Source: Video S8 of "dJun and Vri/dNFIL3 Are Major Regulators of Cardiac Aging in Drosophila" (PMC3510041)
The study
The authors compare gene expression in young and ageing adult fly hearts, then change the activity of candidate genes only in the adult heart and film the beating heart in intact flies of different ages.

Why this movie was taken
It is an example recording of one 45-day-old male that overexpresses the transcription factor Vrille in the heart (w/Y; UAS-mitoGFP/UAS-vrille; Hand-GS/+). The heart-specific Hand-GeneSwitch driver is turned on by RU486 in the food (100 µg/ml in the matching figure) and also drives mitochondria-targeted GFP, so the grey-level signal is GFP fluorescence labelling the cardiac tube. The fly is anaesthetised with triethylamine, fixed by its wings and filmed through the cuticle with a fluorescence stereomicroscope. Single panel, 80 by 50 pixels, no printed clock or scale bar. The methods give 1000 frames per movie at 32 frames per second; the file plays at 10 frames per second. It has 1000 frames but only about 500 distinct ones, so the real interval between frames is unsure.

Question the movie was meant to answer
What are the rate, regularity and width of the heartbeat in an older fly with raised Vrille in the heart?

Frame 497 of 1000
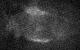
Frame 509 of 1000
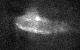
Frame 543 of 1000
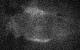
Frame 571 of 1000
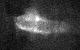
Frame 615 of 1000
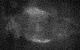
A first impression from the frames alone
Contraction converges from both visible ends, leaving the mid-chamber briefly as a wide sac between two tightened ends. The blunt end is drawn in and the tube is compact while the mid-chamber is still wide at 58, 799, 941 and 970. By 371, and then 656 and 856, the middle is following. Each of these frames lies just before or within a counted beat, so this is a repeated phase, not an occasional failed twitch. At 655 the notes record a slight mid-chamber bulge. A fly heart is usually described as pumping with a wave from one end or the other, and in other work it can reverse direction. Convergence within every beat would press haemolymph inward before ejection. Inference: two excitation sites, fast excitation with a late-shortening middle, or a middle held open by the blood displaced from the ends.

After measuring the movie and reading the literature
Both visible heart ends move before the middle
In one old fly with raised Vrille, one visible end of the front heart chamber pulls in and the other narrows about 30 ms before the wide middle in 48 of 48 measurable beats, but the cause is untested and the five other movies opened do not clearly repeat it.

What cannot be tested comes first. The movie has no calcium, voltage, pressure or flow signal, shows only the front of the heart, and is the only vrille-overexpression fly available. The cause of what follows is therefore unknown.

The first reader saw both visible ends of this heart tighten before the middle. The order is real in this fly. The view is the anterior A1/A2 heart. Each distinct frame is shown twice, and taking one as 62.5 ms gives a period of 584 ms, near the published value. Tracking regions separately, both ends passed half-contraction before the middle in 48 of 48 measurable beats: the left tip by 0.55 frame and the right tube by 0.43-0.55, about 27-34 ms. Twelve of 49 upstrokes show it in a single frame; no relaxation frame does. Relaxation does not retrace the path, so this is not a fixed distortion of the measure.

Several results narrow the claim. The outermost left end mainly retracts lengthwise; its width does not fall. At frames 799, 855, 941 and 969 the left has begun but the right is only 15-19% contracted. Before each beat the view slides 1-2.5 pixels right, and that slide alone reproduces the supposed bulge. It does not reproduce the right tube's narrowing, which begins while the middle is still wide.

None of five other movies clearly repeats it. The age-matched control and dJun-IR flies show about zero, a 60-day control shows the left end only, and in vrille-IR the right end is not measurable. A cruder comparison hints at small end leads in three controls, and three of the five movies have barely two samples per beat. Thinning the main movie still recovered its lead, so an equal lead should have been visible in the slower controls, but a smaller one might not be.

The most likely account, inferred at about 50%, is quick excitation of the whole segment with a late, wide, loaded middle. A single wave from outside the view that also pulls the left tip is the main rival. Two pacemakers are possible but not needed, since most of the middle moves together.

The paper reports slow, dilated hearts from a single-line measurement. No passage found or figure viewed reports regional timing. The nearest paper opened describes segments beating at different rates after conduction block. What is left as new is a fixed lag of the middle within one chamber, in one fly.

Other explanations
(1) Single wave from the posterior, with the left tip partly pulled (about 25%). For: the view slides right before anything narrows, the right tube narrows early, and the left lead is mainly retraction. Against: between 0.7 and 0.5 sample before mid-rise the left blob moves 4.5-6.5 px while the dorsal patch and left ventral wall move -0.5 to -1.5 px, so this is not a whole-heart pull; columns 14-20 also narrow ahead of the middle.

(2) Slide, tilt or focus only (about 10%). For: a real 1-2.5 px slide explains up to 0.34 of the left signal and the bulge. Against: it gives only 0.02-0.09 in the right tube, where frame 57 shows about 0.5; the right tube narrows 22.3 to 15.0 px at columns 60-66 while columns 38-44 widen 33.4 to 34.8.

(3) Two excitation sites with converging waves (about 10%). For: the order itself. Against: most of columns 14-50 move nearly together, with no travelling front; no electrical data; two sites would have to stay locked for 48 beats.

(4) Delayed conduction or sick muscle in the middle (about 5%). Not separable by wall motion.

Rolling readout or codec blending (under 1%, inference) would not make both sides lead while the centre lags.

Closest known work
Nearest, PMC6908436 (passages opened): asynchronous Drosophila heartbeats, anterior and posterior segments beating at different rates, attributed to partial conduction block; calcium peaks align with contraction onset in A3 and A4 of normal hearts. Same: regional mistiming along the fly heart. Differs and left as new: a fixed lag of the middle on every coupled beat, seen in A1/A2 of one vrille OE fly.
PMC5362267 (passages opened): anterograde and retrograde peristalsis with periodic reversal, and relaxation defects with age in intact flies; no end-to-middle convergence in the passages read.
PMC10130661 (passages opened): review; mentions asynchronous heartbeat as abnormal conduction.
PMC2944847 (abstract only): alternating one-way waves in the mosquito heart.
Dulcis and Levine 2005 (PMC6725498) could not be opened and might describe regional timing; older insect-heart literature was not reachable.

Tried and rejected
Bulge as evidence of haemolymph pressed inward: rejected as independent evidence; a rigid 2.5 px slide reproduces it.
Left before right as one-way order: not kept; depends on the left measure used.
Left end as a narrowing: not kept for the outermost columns 6-12, whose width does not fall.
Static non-linearity: rejected by the rise/fall loop.
Lead depending on preceding interval: no clear effect (rho 0.24, p 0.10 left; rho 0.03 right).
Low frame rate hiding the effect: S8 thinned two- or three-fold still gave right-tube leads of 0.28-0.49 and left leads of 0.45-0.77 original samples, but three-fold thinning also gave a spurious, noisy +0.13±0.17 at mid columns, so small leads elsewhere cannot be ruled out.
Cause by Vrille, age or dilation: cannot be tested with one fly per condition.

